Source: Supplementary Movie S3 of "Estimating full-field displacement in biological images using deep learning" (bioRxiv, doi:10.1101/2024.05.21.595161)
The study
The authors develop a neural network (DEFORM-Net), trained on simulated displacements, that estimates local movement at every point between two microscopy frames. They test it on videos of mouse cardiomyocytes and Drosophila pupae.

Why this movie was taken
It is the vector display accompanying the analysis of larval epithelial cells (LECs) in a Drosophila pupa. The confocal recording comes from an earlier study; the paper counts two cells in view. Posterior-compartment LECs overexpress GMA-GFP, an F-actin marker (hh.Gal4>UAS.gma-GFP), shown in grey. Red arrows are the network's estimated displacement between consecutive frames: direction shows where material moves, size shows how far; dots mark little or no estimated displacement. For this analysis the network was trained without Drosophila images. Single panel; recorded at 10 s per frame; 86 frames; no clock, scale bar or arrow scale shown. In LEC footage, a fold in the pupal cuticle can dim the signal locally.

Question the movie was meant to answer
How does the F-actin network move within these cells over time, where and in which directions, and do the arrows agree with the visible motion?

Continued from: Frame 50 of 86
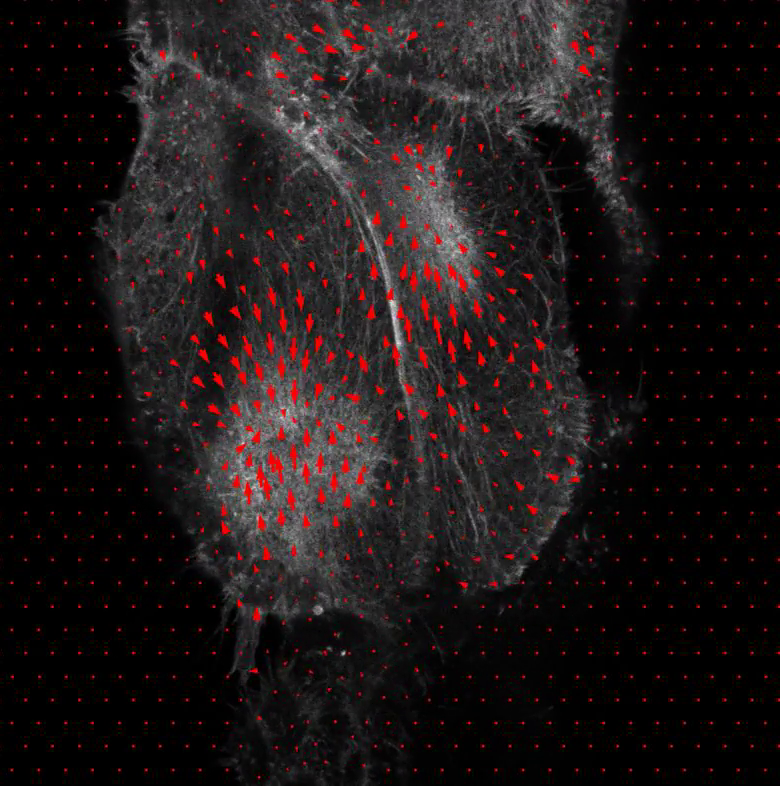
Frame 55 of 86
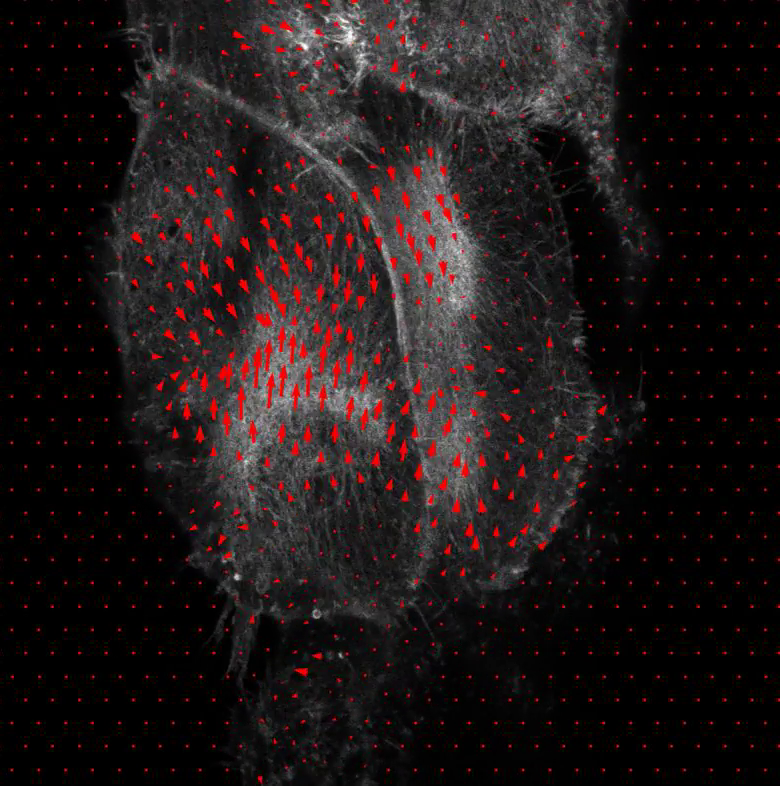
The bundled-side cell's third contraction sweeps from mid-cell toward its upper half, strengthening as it goes. Actin behind the sink streams forward faster from frame 51, while inflow ahead reaches farther up the cell, so the inflow weakening I noted at frame 50 was temporary. The dense mesh keeps growing into that inflow, again suggesting assembly and probably Rho-driven myosin recruitment at its front. Because actin near the front moves faster than actin behind, the rear network is stretched; with probable disassembly, it clears to fine fibres behind a dense arc.

The neighbour starts a sixth pulse in its lower half. Inflow to the upper focus fades by frame 52; lower-half actin then converges from the flanks and far margin, forming new mesh beside the cable from frame 53. The upper focus is still dense as its actin streams down, so one focus need not dissolve before the next forms.

Beyond the upper border, converging actin condenses into bright clumps, indicating renewed contraction there.

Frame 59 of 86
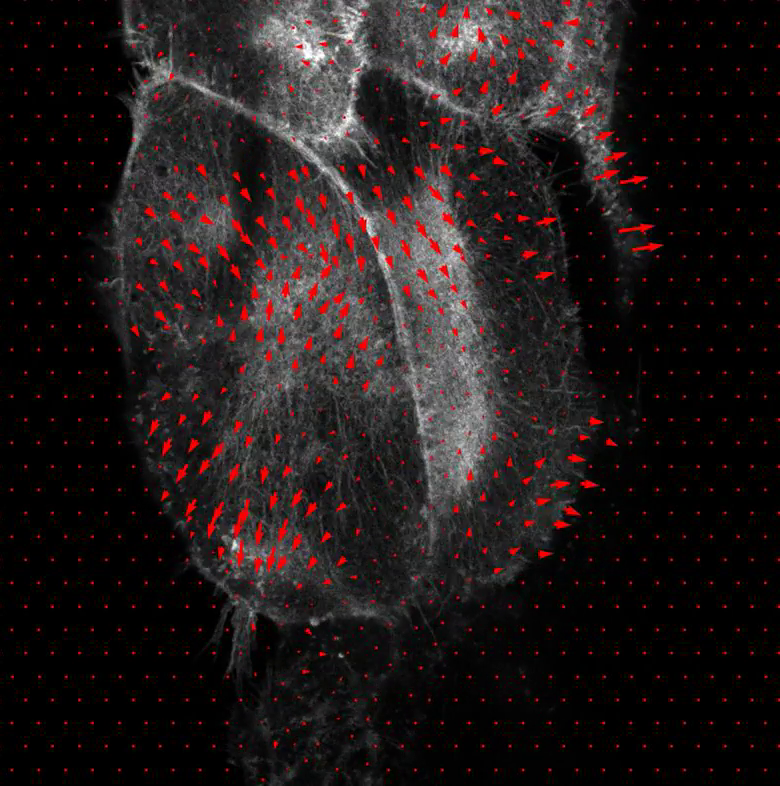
The bundled-side cell starts a fourth far-end contraction before its third has finished. From frame 56, actin near the outer corner of the far end turns toward the margin. This flow strengthens through frame 59 as a small, dense focus forms there. Convergence began at this end around frames 17 and 36 before, so the roughly three-minute rhythm holds, probably set by recurring Rho-myosin activation. Meanwhile, convergence in the upper half weakens and the sharp arc loosens into a diffuse mesh, probably through falling myosin activity and filament turnover. Between the two sites the network is drawn apart into long fibres.

The neighbour's sixth pulse does not replace the upper focus: new mesh joins it in one continuous band along the cable. Inflow from the lower end fades by frame 58 while actin from the upper end keeps arriving, so end-to-end alternation is not strict.

A brief jolt runs through the tissue. At frame 57 the neighbour's outer margin appears to move inward as tissue below the pair moves the opposite way; its fringe dims at frame 58, and at frame 59 that margin and that of the cell beyond the upper border move outward together. Such a back-and-forth shift fits tissue movement under the cuticle better than relaxation.

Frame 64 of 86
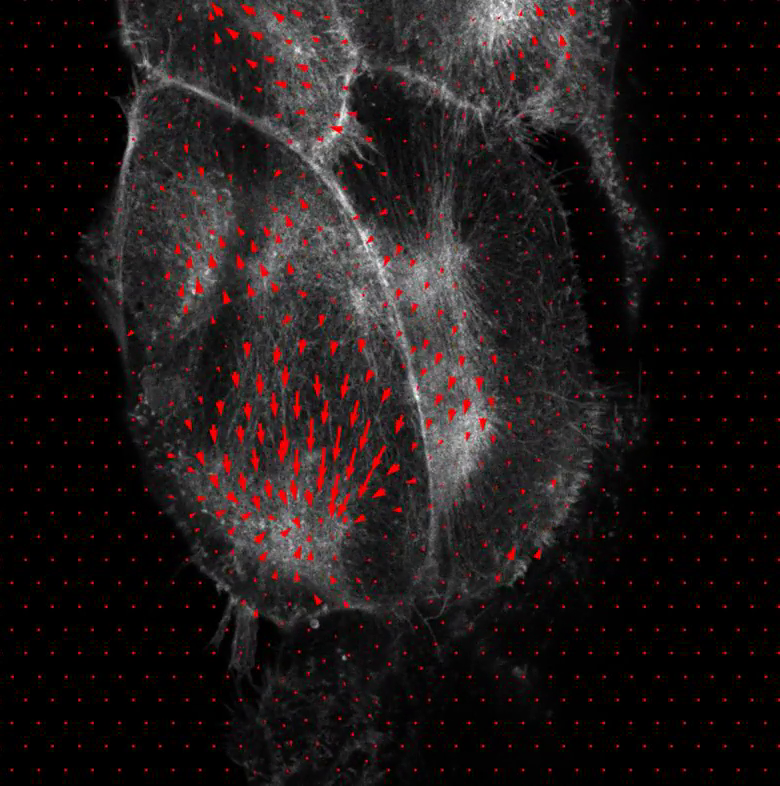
The bundled-side cell is now fully in its fourth far-end contraction, with the third dying away. Backward flow, at first strongest along the outer flank, spreads toward the cable and becomes fastest there by frame 64. Dense mesh spreads inward from the margin, and by frames 63-64 actin also enters from the margin, completing a sink as at frames 24 and 43-45. That spacing again fits a cycle of a little over three minutes, probably Rho-myosin activation with network turnover. Ahead, the third contraction's mesh keeps moving forward and breaks into patches as that flow fades; between the two, diverging flow stretches the cortex into long fibres.

The neighbour's continuous band begins to separate. Inflow from its upper end weakens after frame 61, leaving long trailing fibres; by frame 64 actin in mid-band moves toward the lower half, possibly a renewed pull there.

The outward margin motion at frame 59 vanishes by frame 60, favouring brief tissue movement. Beyond the upper border, one cell's clumps disperse as actin streams away, while the adjoining cell condenses a focus.

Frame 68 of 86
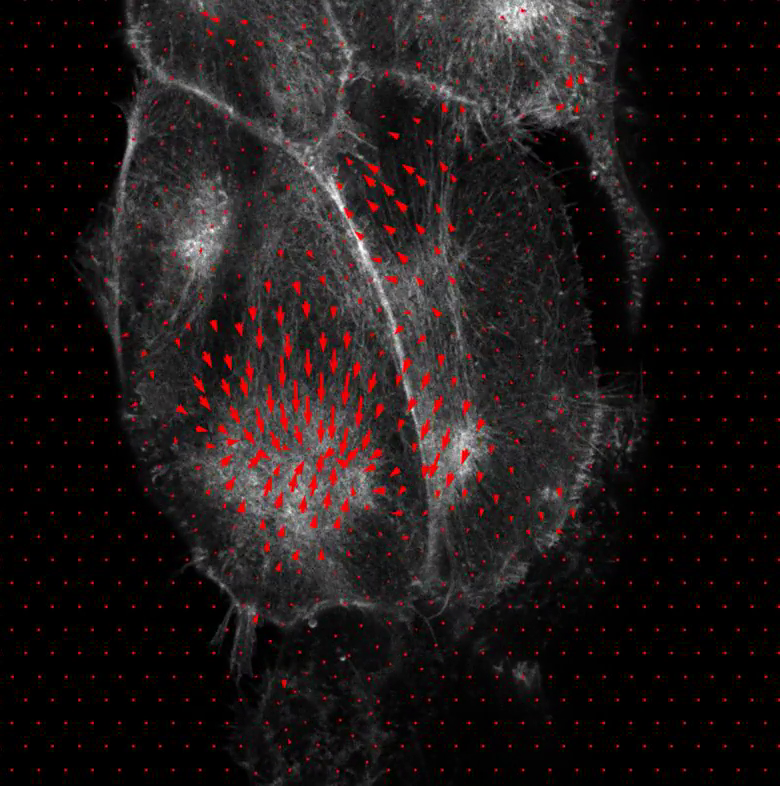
The bundled-side cell's fourth contraction leaves the far end for mid-cell, as the previous three did. Actin behind the sink streams forward more strongly from frame 65, while inflow ahead stays fast and draws on actin farther up the cell. The dense mesh nevertheless advances into that inflow, again favouring new assembly and myosin recruitment at its front, probably Rho-driven. The third contraction's remnants diverge: the outer patch compacts into a bright focus as its forward flow stops by frame 68, while the cable-side patch thins into fibres. Residual contractility probably persists in the former as the latter turns over.

The neighbour's band comes apart. Its upper focus unravels, and its lower focus shrinks to a compact core drifting toward the far end, perhaps by disassembly and continued pulling. From frame 67, upper-end actin accelerates toward the upper cable; without clear mesh there yet, a seventh pulse is only probable.

Beyond the upper border, the adjoining cell's focus tightens into an aster with radiating fibres.

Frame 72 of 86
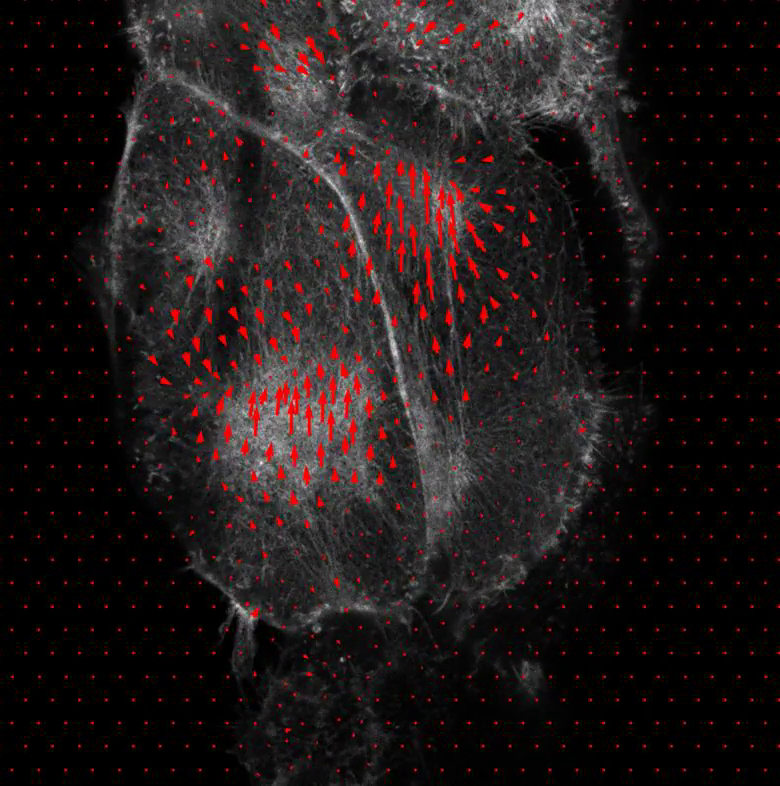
The bundled-side cell's fourth contraction moves from mid-cell toward the upper half. The sink advances at each step as forward flow comes to occupy nearly the whole mesh, while inflow ahead fades from frame 70. Transport of existing actin may therefore contribute more to this advance than before, alongside probable Rho-driven assembly at the front. The third contraction's outer patch loosens and dims by frame 72, so any residual contractility there was brief. The weaker inflow need not mean relaxation, since it also dipped at frame 50 and then recovered.

The neighbour's seventh pulse is confirmed. Upper-half flow accelerates from frame 70, draws in actin from the outer flank, and turns from the cable toward a sink farther inside the cell, where mesh forms by frames 71-72. The lower core stops drifting toward the far end and disperses into fibres, probably by disassembly and tension.

Beyond the upper border, the aster spreads into broader mesh, while the adjoining cell gathers actin beside its border, suggesting another contraction.

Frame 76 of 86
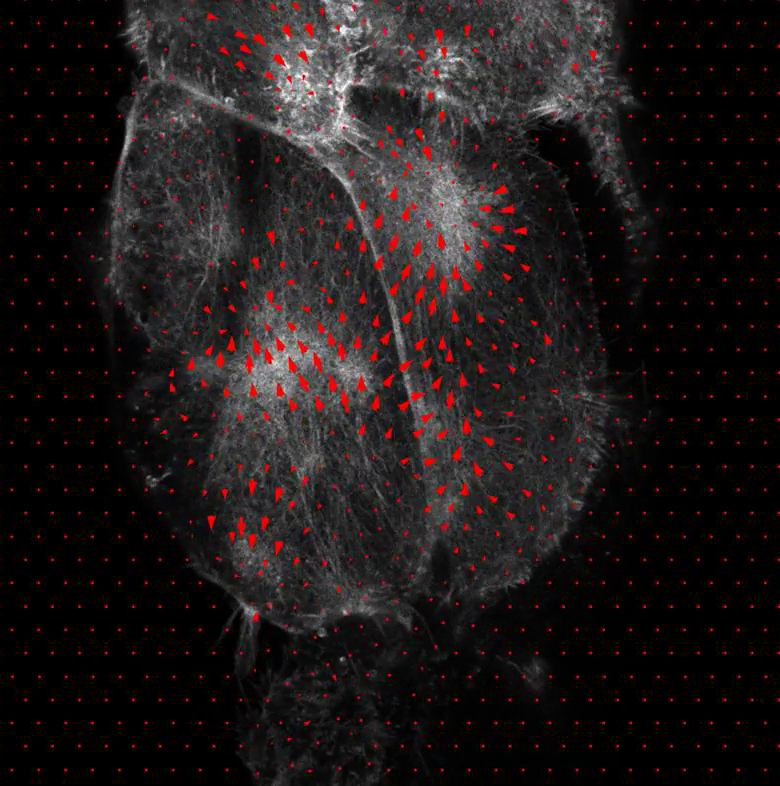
The bundled-side cell starts a fifth far-end contraction while its fourth winds down. Near the outer corner of the far end, actin turns back toward the margin, faintly at frame 74 and clearly at frame 75, and by frame 76 the flow is stronger around a small, faint patch. Earlier convergence began here around frames 17, 36 and 55, so the cycle stays close to three minutes, probably set by recurring Rho-myosin activation. The fourth contraction's forward flow slows as its mesh narrows into a band in the upper half, trailing long fibres; the third's outer patch is now only fibres.

The neighbour's seventh pulse compacts into a dense focus with radiating fibres, and its inflow is fading by frame 76. Weak convergence then appears in its lower half beside the cable, where mesh is faint, and the cable there moves toward this cell: possibly an eighth pulse.

Beyond the upper border, the suspected contraction is confirmed. Actin streams into a bright focus beside the border, and the upper cable becomes more sharply bent next to it, consistent with pulling across the junction.

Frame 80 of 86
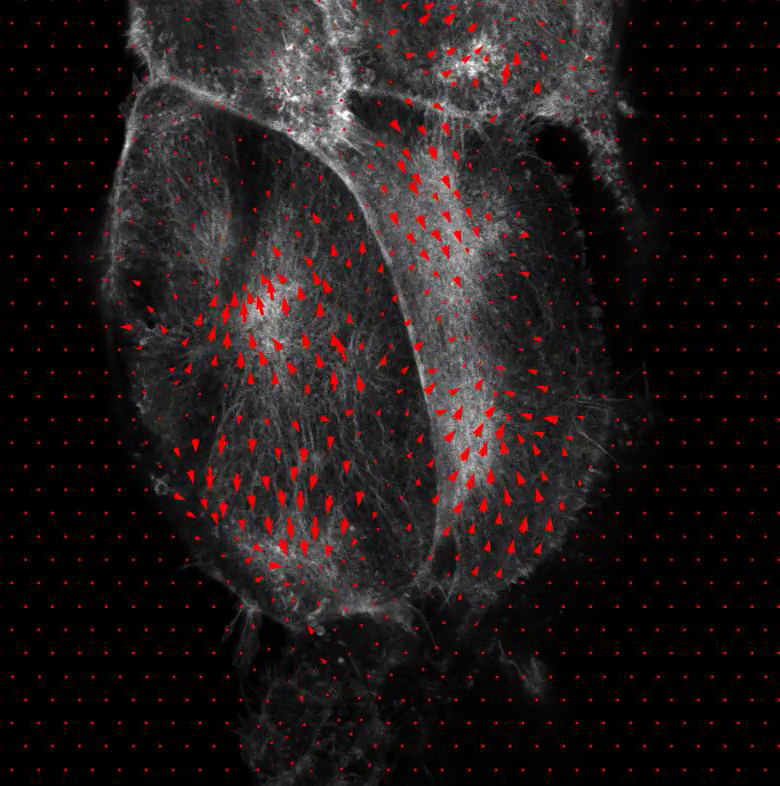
The bundled-side cell's fifth far-end contraction is confirmed. Backward flow spreads from the outer corner across toward the cable, and dense mesh builds along the far margin. Its fourth contraction was not simply winding down, as I wrote at frame 76: at frames 77-79 actin ahead briefly flows back, and the outer part of the band compacts into a bright focus while the cable-side part frays. By frame 80 that inflow has faded and the focus loosens as it moves forward. Opposed flows between the two sites stretch the cortex into long fibres.

The neighbour's eighth pulse is also confirmed. Convergence jumps at frame 77 as GMA-GFP rises in the same lower-half site, so assembly and inflow start together, and a dense mesh condenses there. The upper focus stays dense but elongates as its actin reverses toward the new site, forming a continuous band like that at frame 59. The lower cable bows toward this cell, again suggesting coupling, probably through myosin tension.

Beyond the upper border, inflow to the border-side focus stops and it dims, while the adjoining cell's clumps brighten.

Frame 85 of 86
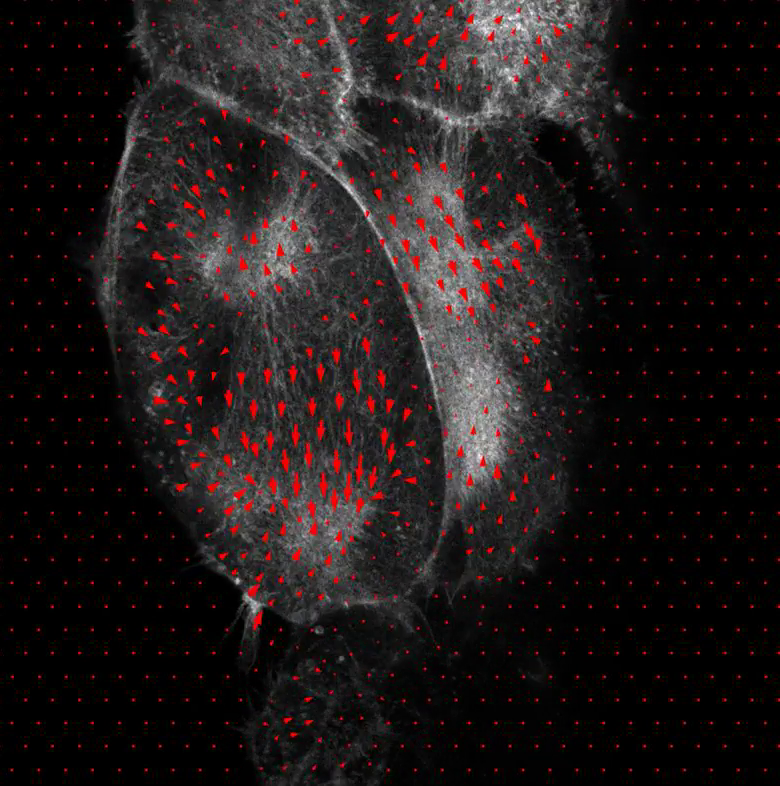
The bundled-side cell completes its fifth far-end contraction into a true sink. Backward flow strengthens and reaches toward mid-cell by frame 85, while actin entering from the margin and flanks builds a broad mesh that spreads inward. Earlier sinks formed around frames 24, 43-45 and 63-64, so a cycle of about three and a half minutes holds, probably set by recurring Rho-myosin activation. Its fourth contraction was not finished at frame 80: the focus, now in the upper half, re-tightens at frames 81-82, and by frames 84-85 actin from the upper end and outer flank converges on two neighbouring patches. One cell thus sustains two contractile sites.

Sideways motion in tissue below the pair at frames 83-85 probably exaggerates some flank inflow, but a uniform shift cannot produce opposed flows.

The neighbour's lower focus compacts as inflow from its far end fades, while upper-half actin still streams down. The lower cable bows further toward it. Its outer fringe dims at frame 85, probably through focus or cuticle shadow.

Beyond the upper border, clumps merge into a dense contracting mesh while the adjoining cell's focus disperses.

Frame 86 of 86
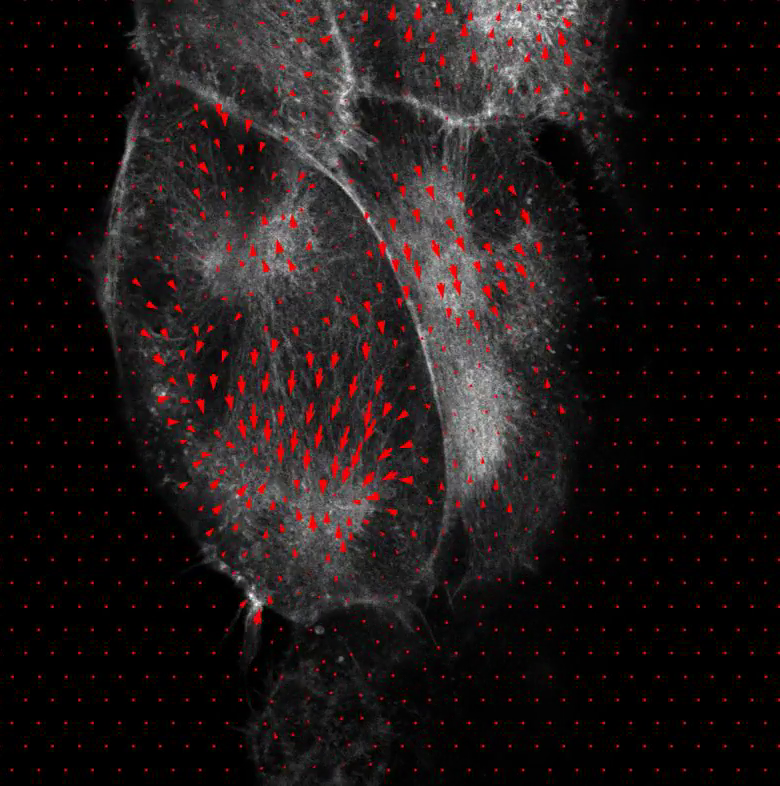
The bundled-side cell's fifth far-end contraction is starting to move inward, as its predecessors did. The line where flows meet shifts slightly toward mid-cell, with forward-moving actin now behind it, while backward flow reaches farther up the cell and angles in more strongly from the cable flank. Its upper-half contraction weakens: inflow from the upper outer flank largely fades, though opposed flows still meet at the patches. Sideways motion below the pair has stopped, so tissue movement probably did inflate that flank inflow at frame 85; inflow lower on the flank persists and is probably cortical.

The neighbour's lower focus stays dense as its far-end inflow nearly stops, while upper-half actin keeps streaming toward it. Beyond the upper border, actin still converges on the dense mesh.

Over 14 minutes, the arrows mostly matched visible actin redistribution, showing recurrent cortical flows. The outlines changed slowly underneath: the bundled cell's two ends have each drawn in by about 4-5 µm and its middle has widened, so it is rounder, as LECs become when they turn from migration to constriction [PMC7132776]. The neighbour's fringe had advanced about 5 µm before it dimmed at frame 85, consistent with slow migration. Myosin pulsing remains the likely cause of the flows, but was not imaged.

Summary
These larval epithelial cells repeatedly gather their cortical F-actin into dense meshes, then loosen them into fibres. Myosin II and Rho kinase colocalise with such foci in LECs [PMC7132776], so myosin pulling and filament turnover probably drive this; GMA-GFP shows only F-actin.

The bundled-side cell, already contracting by 30 s, begins new convergence at its far end near 2:40, 5:50, 9:00 and 11:50, and each becomes a full sink about a minute or more later. Mid-cell repeats about every 3.5 minutes. All four completed contractions travel from the far end into the upper half, the first fading there; the fifth is only starting inward at 14:10. Later waves are slower and overlap, so one cell can hold two contractile sites.

The neighbour makes eight pulses, mostly alternating between its halves: about every two minutes at first, then at uneven gaps of one to three minutes. Old foci loosen as their actin streams away. Cells beyond the upper border pulse too.

Outlines also change. The bundled cell shortens by about a tenth and widens, becoming rounder, its far margin tugged in with the contractions. The neighbour's fringed margin advances about 5 µm. A lamellipodium with two alternating foci at the back marks migrating LECs [PMC7132776], which fits the neighbour.

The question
F-actin moves mainly along each cell's long axis, at up to about 5 µm per minute, converging on temporary sinks from both ends and the flanks, then reversing or diverging as contraction moves or relaxes. Frames 24, 45 and 68 show this best: opposed arrows surround dense mesh. Frame 86 shows two sites in one cell. The estimates agree well with the visible motion: directions recovered separately from the actin texture typically differ by less than 20°. Even at the compact spot, which lags the network around frames 20-24, the companion displacement map slows locally at first. Arrows do not lead brightening: GMA-GFP usually starts rising 10-20 s before, or together with, convergence. Sideways motion at frames 33-34, 36, 57 and 83-85 is probably tissue movement. The comparison uses the same images, so true accuracy stays untested.

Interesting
First, the bundled-side cell's contractions start at the far end and advance against incoming actin. The front moves at about 11-17 µm per minute, two to three times faster than the actin itself, and local signal rises more than inflow can supply, then falls faster than outflow removes. This fits an assembly-disassembly wave, perhaps an excitable Rho-actomyosin wave like those in other cells [PMC9206115, PMC10659369]. I am confident of the pattern, moderately of the cause; movement in depth could alter brightness. Image Rho and myosin II sensors with GMA, and inhibit Rho kinase acutely; its knockdown already makes LEC foci diffuse or absent [PMC7132776].

Second, the neighbour's halves each repeat about every four minutes, usually out of step, slower than the three-minute median reported for LEC foci [PMC7132776]. Two local oscillators may compete for actin or myosin. Confidence is moderate, because a continuous band breaks the alternation around frame 59 and again at frame 80. Longer recordings, or local optogenetic Rho activation at one end, would test it.

Third, the shared border moves toward whichever cell contracts beside it. Its upper part follows actin in the neighbour's upper focus closely (correlation about 0.9); its middle moves toward the bundled cell when that cell's mid-region is dense (0.7) and toward the neighbour with its lower focus (0.5). Tension probably passes across the junction, although the rhythms, 3.5 and 4 minutes, are not locked. Confidence is fairly high for the link, moderate for cause. Laser-cut the border at different phases and measure recoil, or stop one cell's contraction and follow its neighbour.

